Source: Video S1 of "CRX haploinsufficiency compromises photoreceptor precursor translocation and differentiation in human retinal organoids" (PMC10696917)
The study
The authors grow retinal organoids from human H9 embryonic stem cells in which one allele of CRX, a photoreceptor transcription factor gene, is replaced by tdTomato (CRX+/-). They compare them with organoids keeping both CRX alleles plus a tdTomato reporter (CRX+/+), and ask what losing one copy does to retinal development.

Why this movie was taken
It is the CRX+/- half of a live-imaging pair; Video S2 shows CRX+/+. A day 60 organoid was held in place and imaged by confocal microscopy (10x objective, low laser power). Red is tdTomato, marking CRX-expressing cells (postmitotic photoreceptor precursors). Each frame is a maximum projection of 30 µm depth. Single panel, 156 frames; the clock (days:hours:minutes:seconds) runs from 0 to about 27.9 h, about 11 min per frame if evenly spaced. No scale bar. In the paper, the organoid's outer edge is the apical side and the interior is basal. White arrows mark cells the authors selected.

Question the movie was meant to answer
Do CRX-expressing cells change position over about a day in organoids with one CRX copy, and if so in which directions and in what manner?

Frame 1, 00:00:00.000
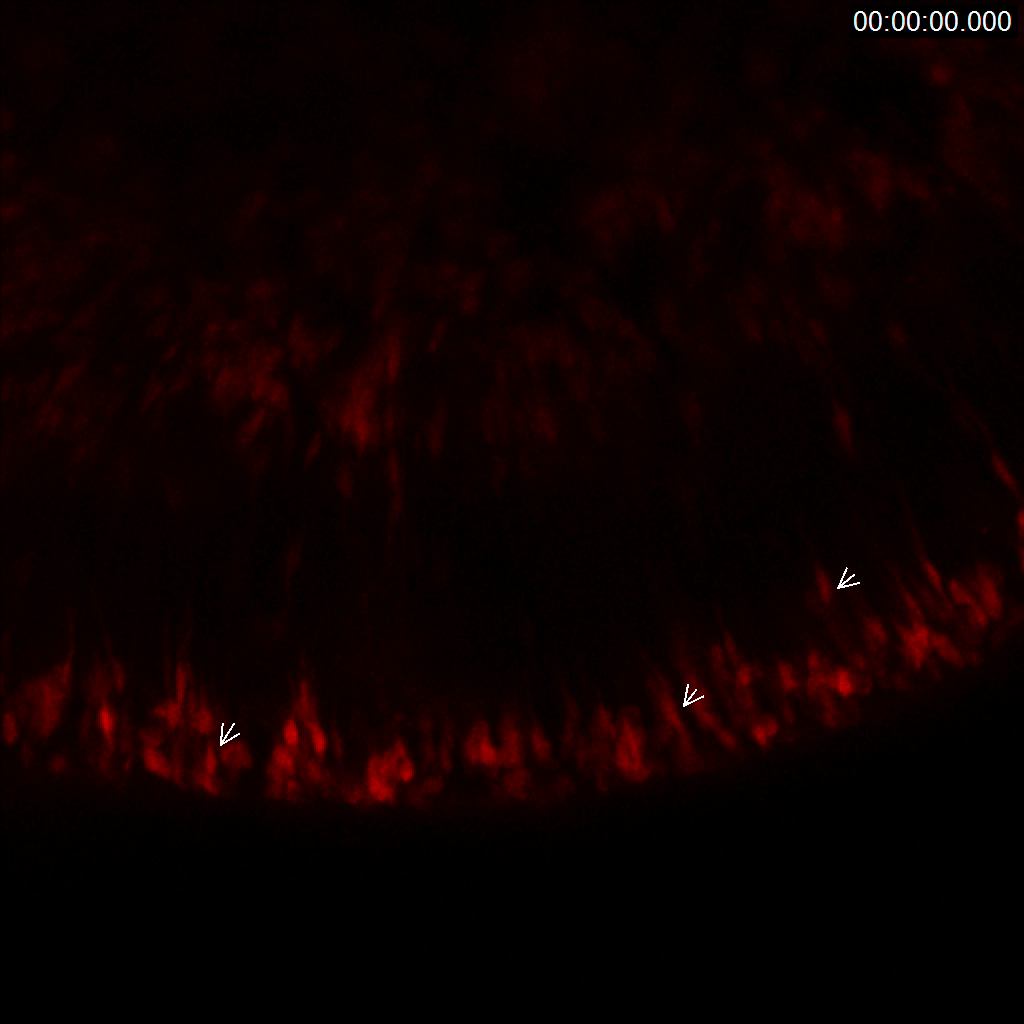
This retinal organoid is building a photoreceptor layer at its outer, apical edge. In developing retina generally, progenitors divide at the apical surface, and daughters committed to a photoreceptor fate leave the cell cycle and switch on CRX. Young photoreceptors need not stay put: in mouse retina their nuclei repeatedly make fast, dynein-dependent apical moves and then drift back basally more slowly, probably pushed by neighbours (PMC8356022). Here tdTomato replaces one CRX allele, so it reports CRX promoter activity and fills the cell, while the remaining allele supplies CRX protein. The experiment asks whether these precursors move when CRX dosage is halved.

At the start, most bright precursors already sit in a band several cells deep along the apical edge. Many are spindle-shaped and radially aligned, and some extend thin processes basally, the polarity expected of cells that could translocate along the radial axis. Two arrowed cells lie within the band; the third sits just basal to it. A few elongated cells occupy the sparse zone further in, and beyond it lies a dimmer, diffuse tdTomato population. Those inner cells may be displaced or migrating precursors, or weaker expressers; light scattering could also dim them. One frame cannot show whether any cell is travelling apically, basally or not at all.

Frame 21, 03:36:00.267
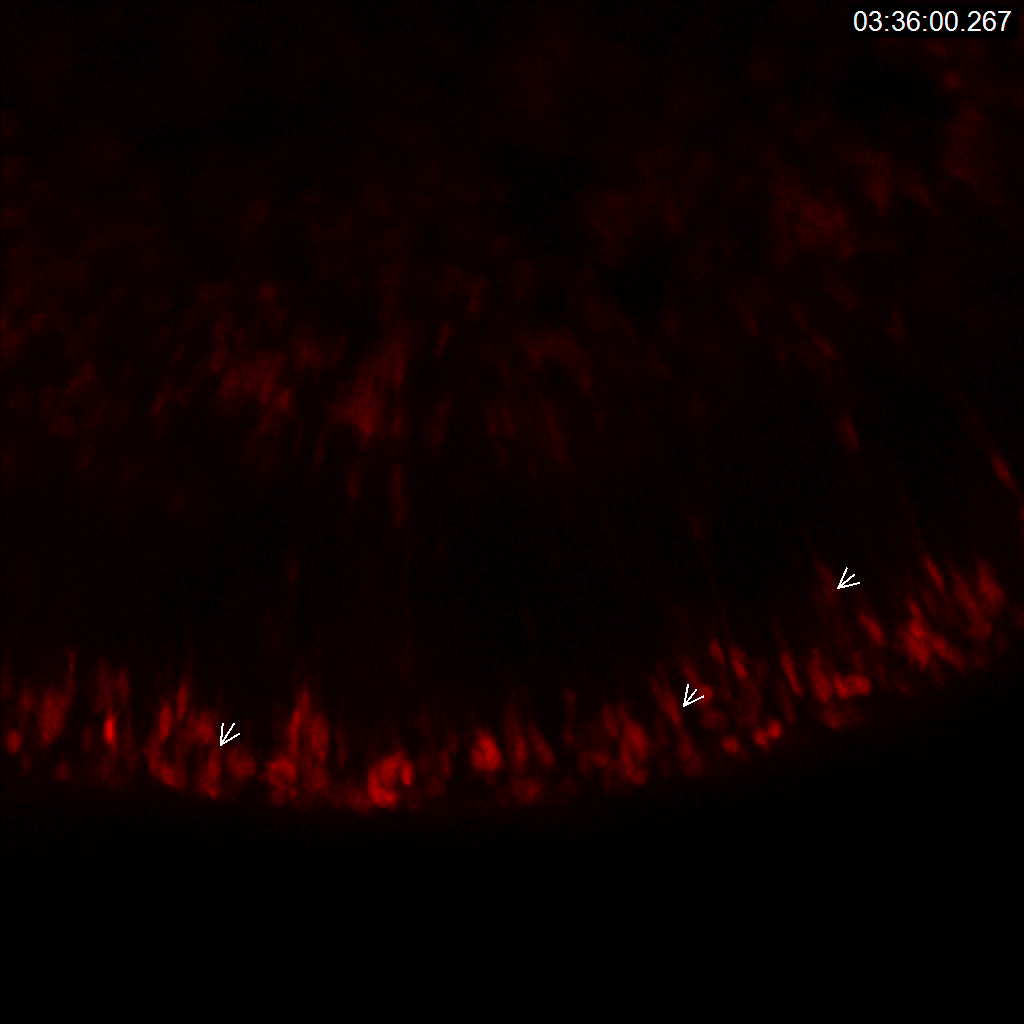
One precursor makes a short apical excursion and comes back, while most of the layer holds its radial position over these 3.6 hours. The arrowed cell just basal to the band slides apically by a little over half a soma length, mostly between about 0.7 and 1.8 hours, until it touches the band's inner edge. It then retraces the same path and by about 3.2 hours is back near its start. Its soma dims somewhat but stays traceable, and a thin basal process marks the line it slides along. tdTomato is a long-lived protein, so the dimming is better explained by a small change in depth than by CRX promoter shutdown. An apical move lasting about an hour resembles the dynein-driven nuclear translocations of mouse photoreceptors (PMC8356022), although no motor is seen here.

The two arrowed cells in the band stay essentially in place. The spindle-shaped cells in the sparse inner zone shift by a third of a soma length at most, and there is no collective flow toward either surface. Neighbouring cells in the band change relative brightness and spacing, consistent with somas shuffling past one another in depth.

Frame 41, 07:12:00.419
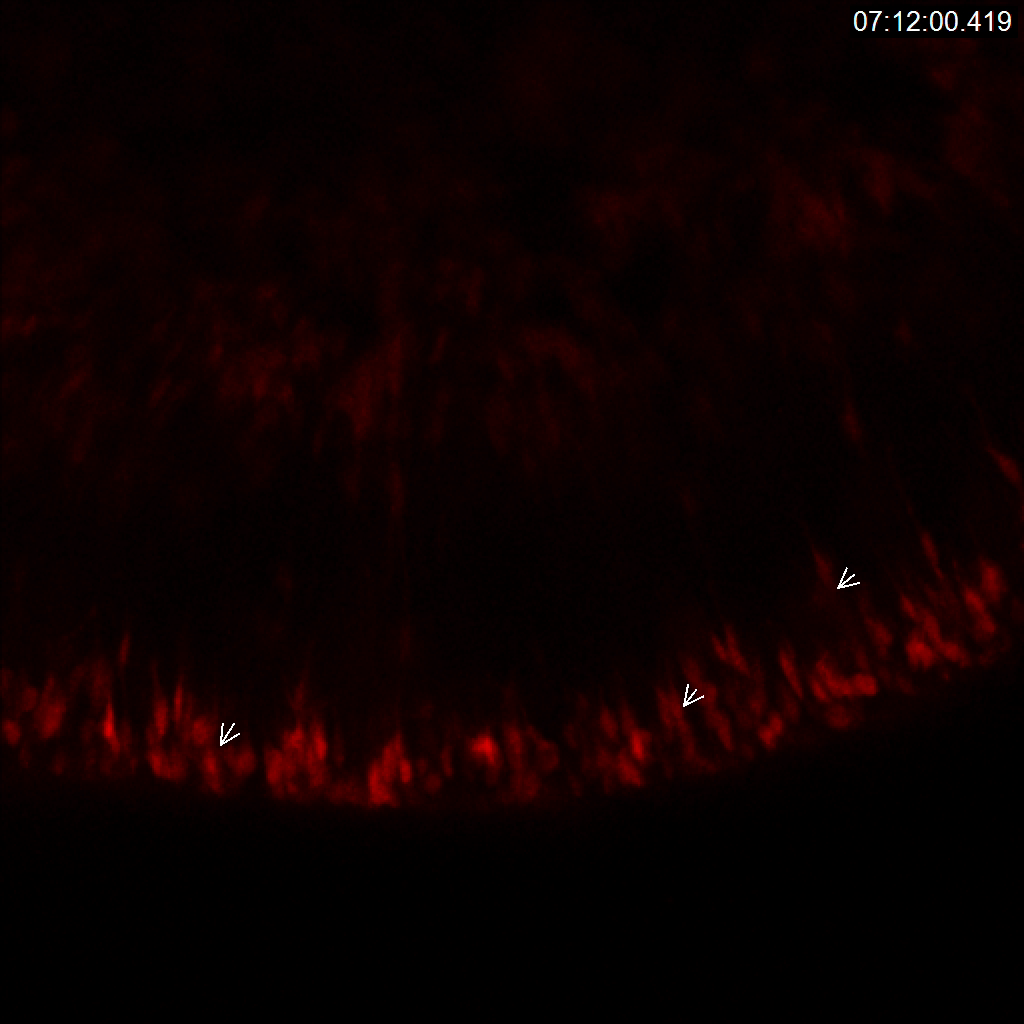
A few precursors are now moving basally out of the band's inner edge, while most of the layer stays in place. The arrowed cell just basal to the band, having returned from its apical excursion, continues in the basal direction by about half a soma length and sharpens into a distinct spindle with a thin basal process after about 6 hours. On the same side of the organoid, a slender precursor at the inner edge also creeps basally by about half a soma length behind a long, thin process.

At the other end of the band, beyond the first arrow, a slender soma frees itself from a clump and shifts basally by roughly two-thirds of a soma length, fastest in the first two hours, leaving a thin tether to the band. Such individual steps suit somas being drawn along their own processes, though neighbours could also push them basally, and movement through depth could contribute.

The two arrowed cells within the band barely move. The inner population dims slightly without visibly migrating, so bleaching or light loss may explain that better than falling CRX expression.

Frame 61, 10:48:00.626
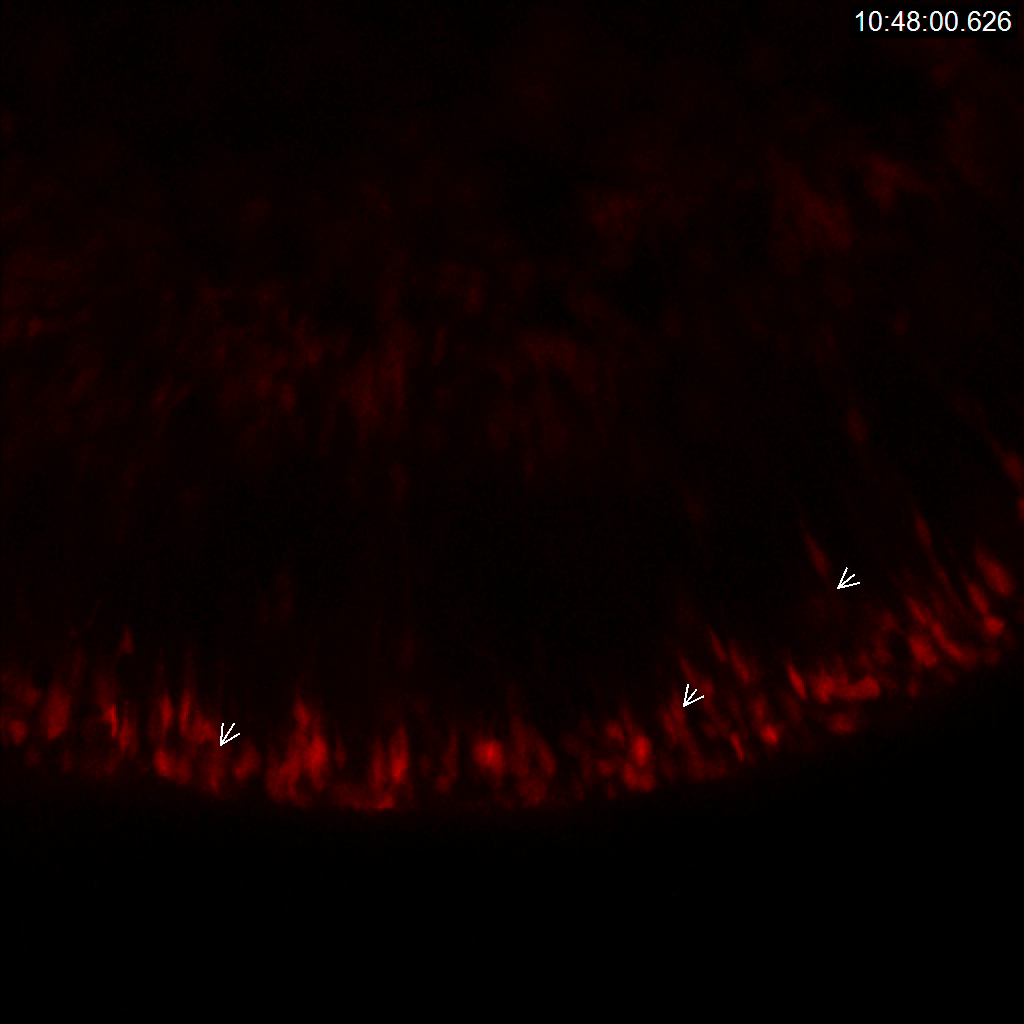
Two precursors beside the basal-most arrow are still advancing basally, slowly and at different speeds. The slender neighbour moves more, by rather over half a soma length, in a steady creep that continues its earlier advance. The arrowed cell's spindle-shaped soma and leading process shift about a third of a soma length deeper. The apical edge drifts slightly the other way, so these are the cells' own movements. Such creeping suits a soma being drawn along an existing process, or eased basally by crowding neighbours; these frames show neither motors nor forces.

Most precursors stay within the band but change shape. At the other end of the band, the slender soma that had freed itself climbs a little further until about 9.4 hours, then settles back slightly and rounds up above a thin apical tether. A compact cluster near the first arrow resolves into parallel radial spindles. The arrowed cell beside them gradually dims without a visible radial path, so it may be sliding in depth. The arrowed cell in the middle of the band holds its position. The inner population again shows no directed migration.

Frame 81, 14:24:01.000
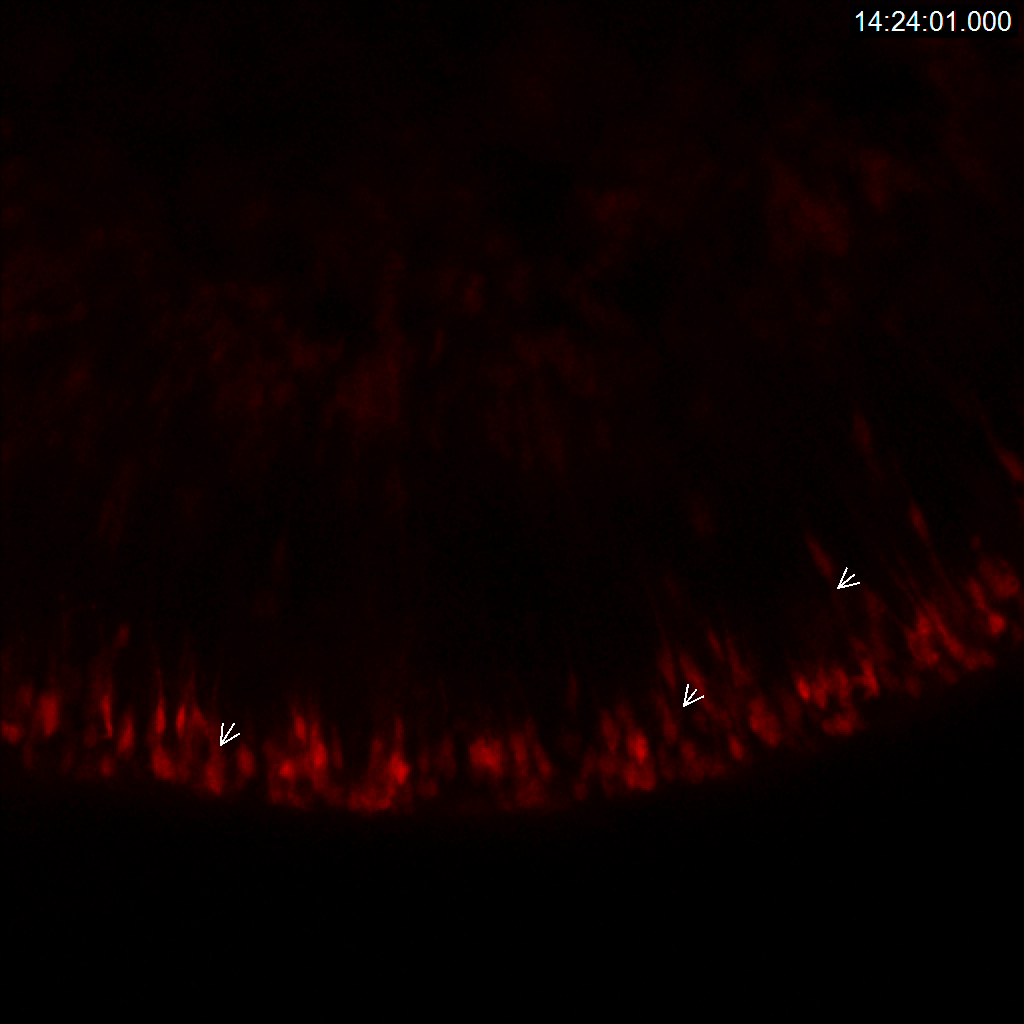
A precursor now leaves the band basally in a fast step. Beside the middle arrow, a slender process reaches basally first; then, from about 13 hours, a soma at the arrow tip, probably the arrowed cell itself, slides up behind it. It covers rather more than one soma length in about 1.4 hours and comes to lie next to another spindle at the band's inner edge. Its position changes smoothly from frame to frame, so it travels and does not merely rise into the imaged depth. A process that leads and a soma that follows suggest active translocation along the process, since passive crowding should give a slower drift.

Elsewhere, basal movement has largely paused. The precursor near the basal-most arrow keeps its spindle shape and thin leading process but gains almost no depth. Its slender neighbour creeps on until about 12 hours, then nearly stops. In CRX+/- tissue, then, these somas move in bouts separated by hours of rest.

Apical to the basal-most arrow, a merged cluster separates into individual cells, one of them bent, suggesting they shift around one another. At the first arrow, a spindle-shaped soma brightens just apical to the arrow tip; if it is the same cell, its earlier dimming was movement through depth. The inner population shows no directed migration.

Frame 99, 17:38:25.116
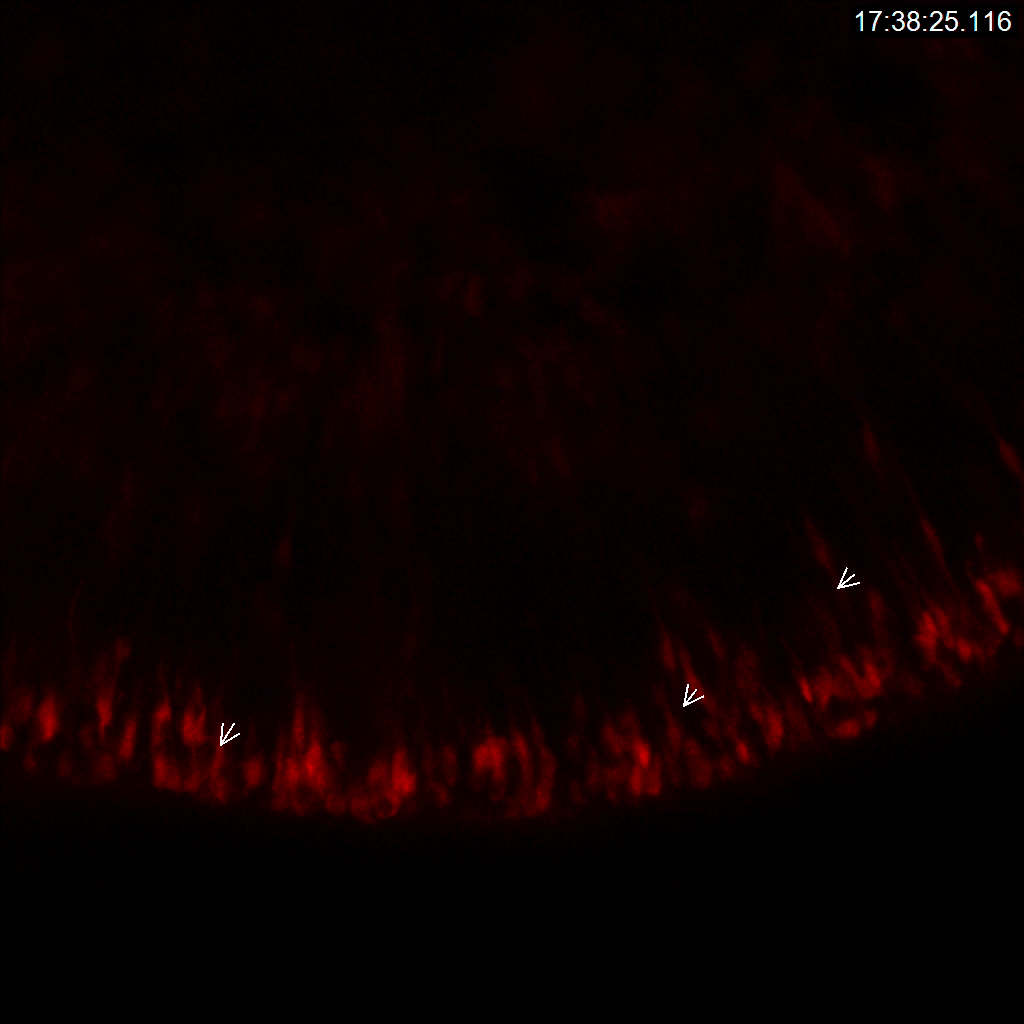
Movement remains individual and in both radial directions. The precursor that left the band beside the middle arrow completes its basal step by about 15.3 hours, gaining roughly another third of a soma length, then rests with its long basal process still extended. Two slender precursors in the sparse zone beside the basal-most arrow, including the neighbour that had crept basally, now sit up to half a soma length closer to the apical edge. The arrowed precursor alongside them does not share this shift, so drift alone is an unlikely cause, though sample warping could contribute: the apical edge itself has moved slightly outward. The somas may be sliding back along their processes.

Around the first arrow, paired spindles merge, then reappear with altered outlines and spacing, while the arrowed cell becomes indistinct again; shuffling through depth fits better than loss of tdTomato. Further along the band, a thin radial process becomes visible basally in the last 1.5 hours without a soma following. It could be new outgrowth or a process entering the imaged depth. Most precursors and the inner population show no directed migration.

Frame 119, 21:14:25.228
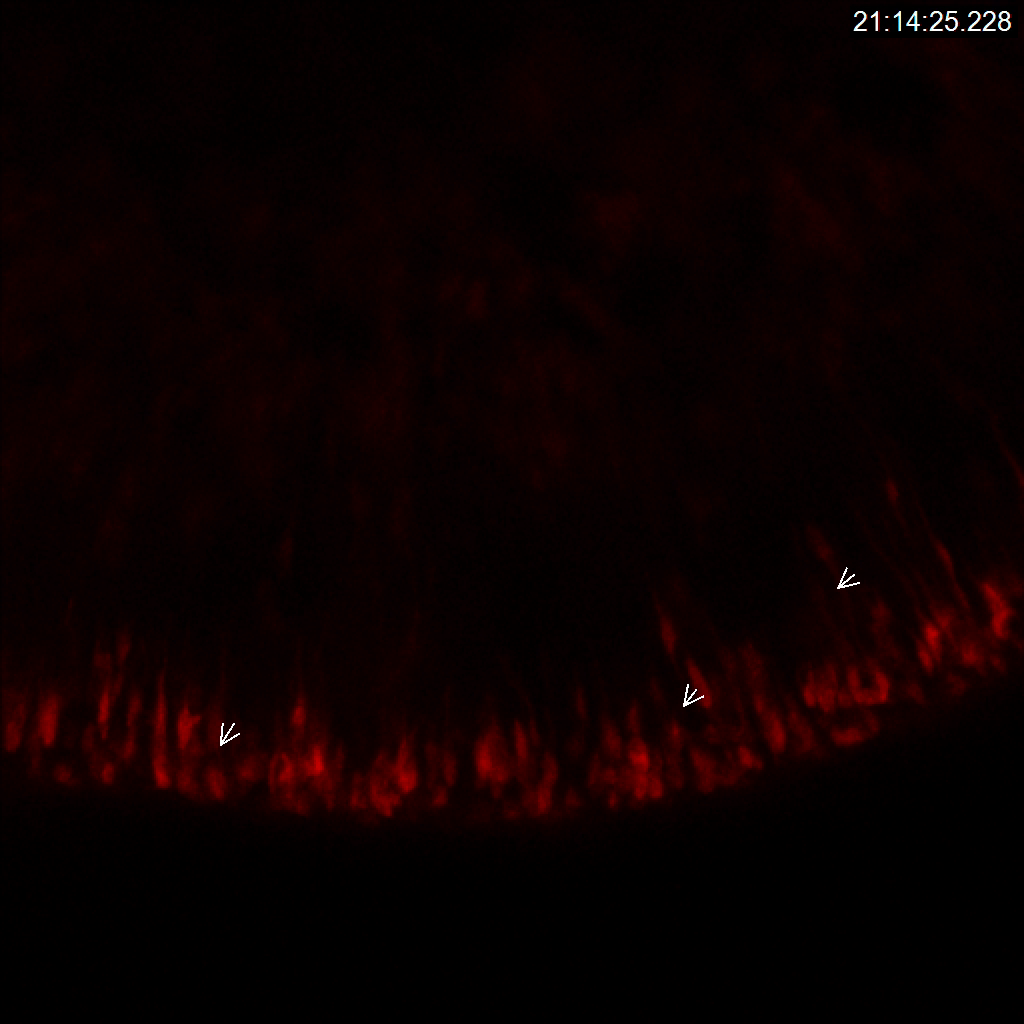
Apical return is now clearer: the two slender precursors in the sparse zone beside the basal-most arrow continue toward the band, one after the other. The deeper one moves rather more than one soma length apically, mostly between roughly 18 and 19.5 hours, then slows. Its neighbour barely moves until the last hour, then slides about half a soma length. The apical edge shifts much less than this, and the staggered timing makes the sample warping I raised earlier less likely. Both keep fine radial processes, so each soma is probably pulled along its process by its own intermittent traction, as in somal translocation. The fast apical slide lasts about as long as the dynein-dependent moves of mouse photoreceptor nuclei (PMC8356022), though no motor is imaged here.

The arrowed precursor nearby dims but nearly holds its depth. Near the middle arrow, the soma that had left the band resumes its basal movement, gaining about half a soma length, while the spindle beside it slips slightly apically, so direction is set cell by cell even between neighbours. Within the band, a cluster rearranges into a ring-like outline without net travel, and the inner population shows no directed migration.

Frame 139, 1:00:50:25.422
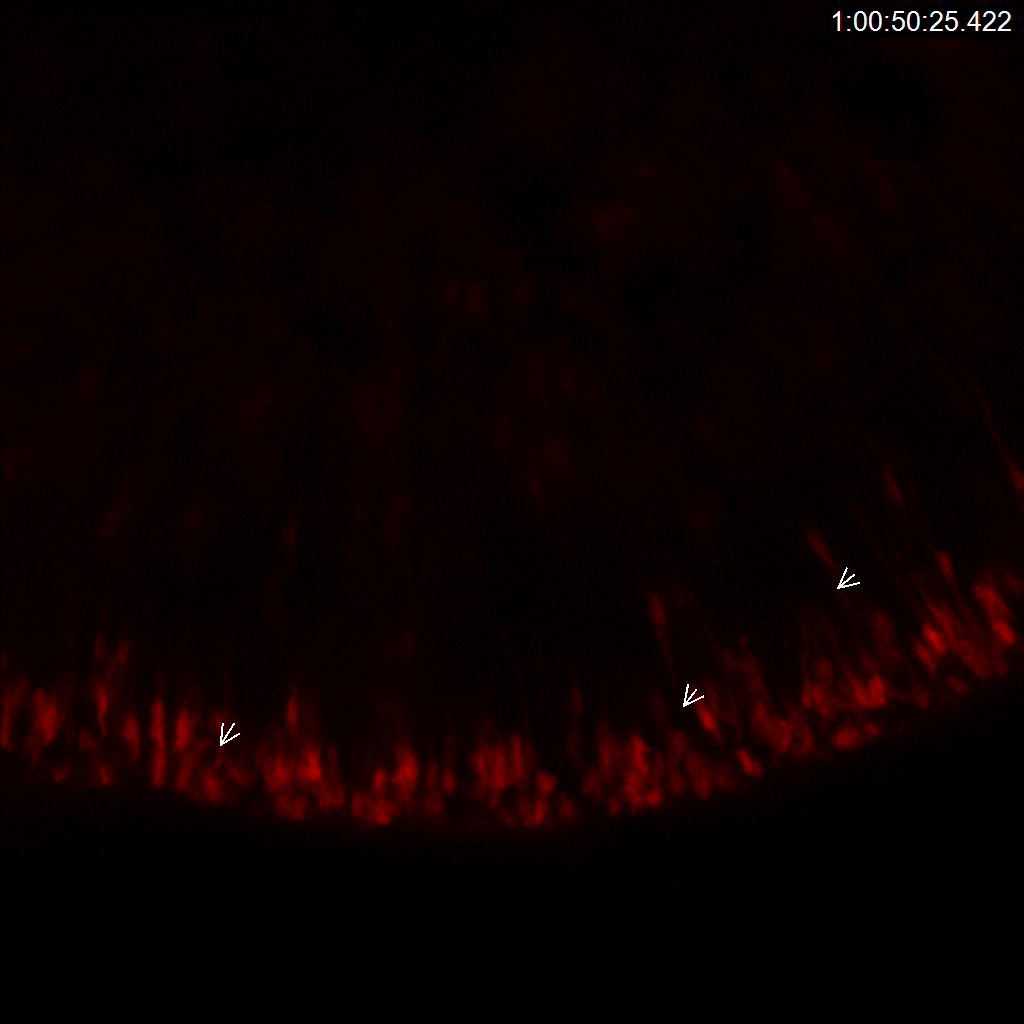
Opposite radial movement of neighbouring precursors is now the clearest event. Of the two spindles near the middle arrow, the more apical one slides about three-quarters of a soma length into the band between roughly 21.8 and 24 hours, then stops and becomes compact and bright. Its partner creeps basally by about half a soma length, leaving a thin process trailing back toward the band. Tissue drift is smaller and cannot send adjacent cells opposite ways. The apical slide is probably traction along the cell's own radial process; the slow basal creep could be traction too, or displacement by cells crowding in on the apical side, the explanation favoured for mouse photoreceptor nuclei (PMC8356022).

The two slender precursors that were returning apically near the basal-most arrow have largely paused: the deeper one stops, and its neighbour gains only a little and becomes more compact. The arrowed cell there brightens again without moving, so its dimming was probably a change in imaged depth. The ring-like cluster loosens into radial spindles. Most other precursors hold position relative to the apical edge, which itself moves slightly outward, and the inner population still shows no directed migration.

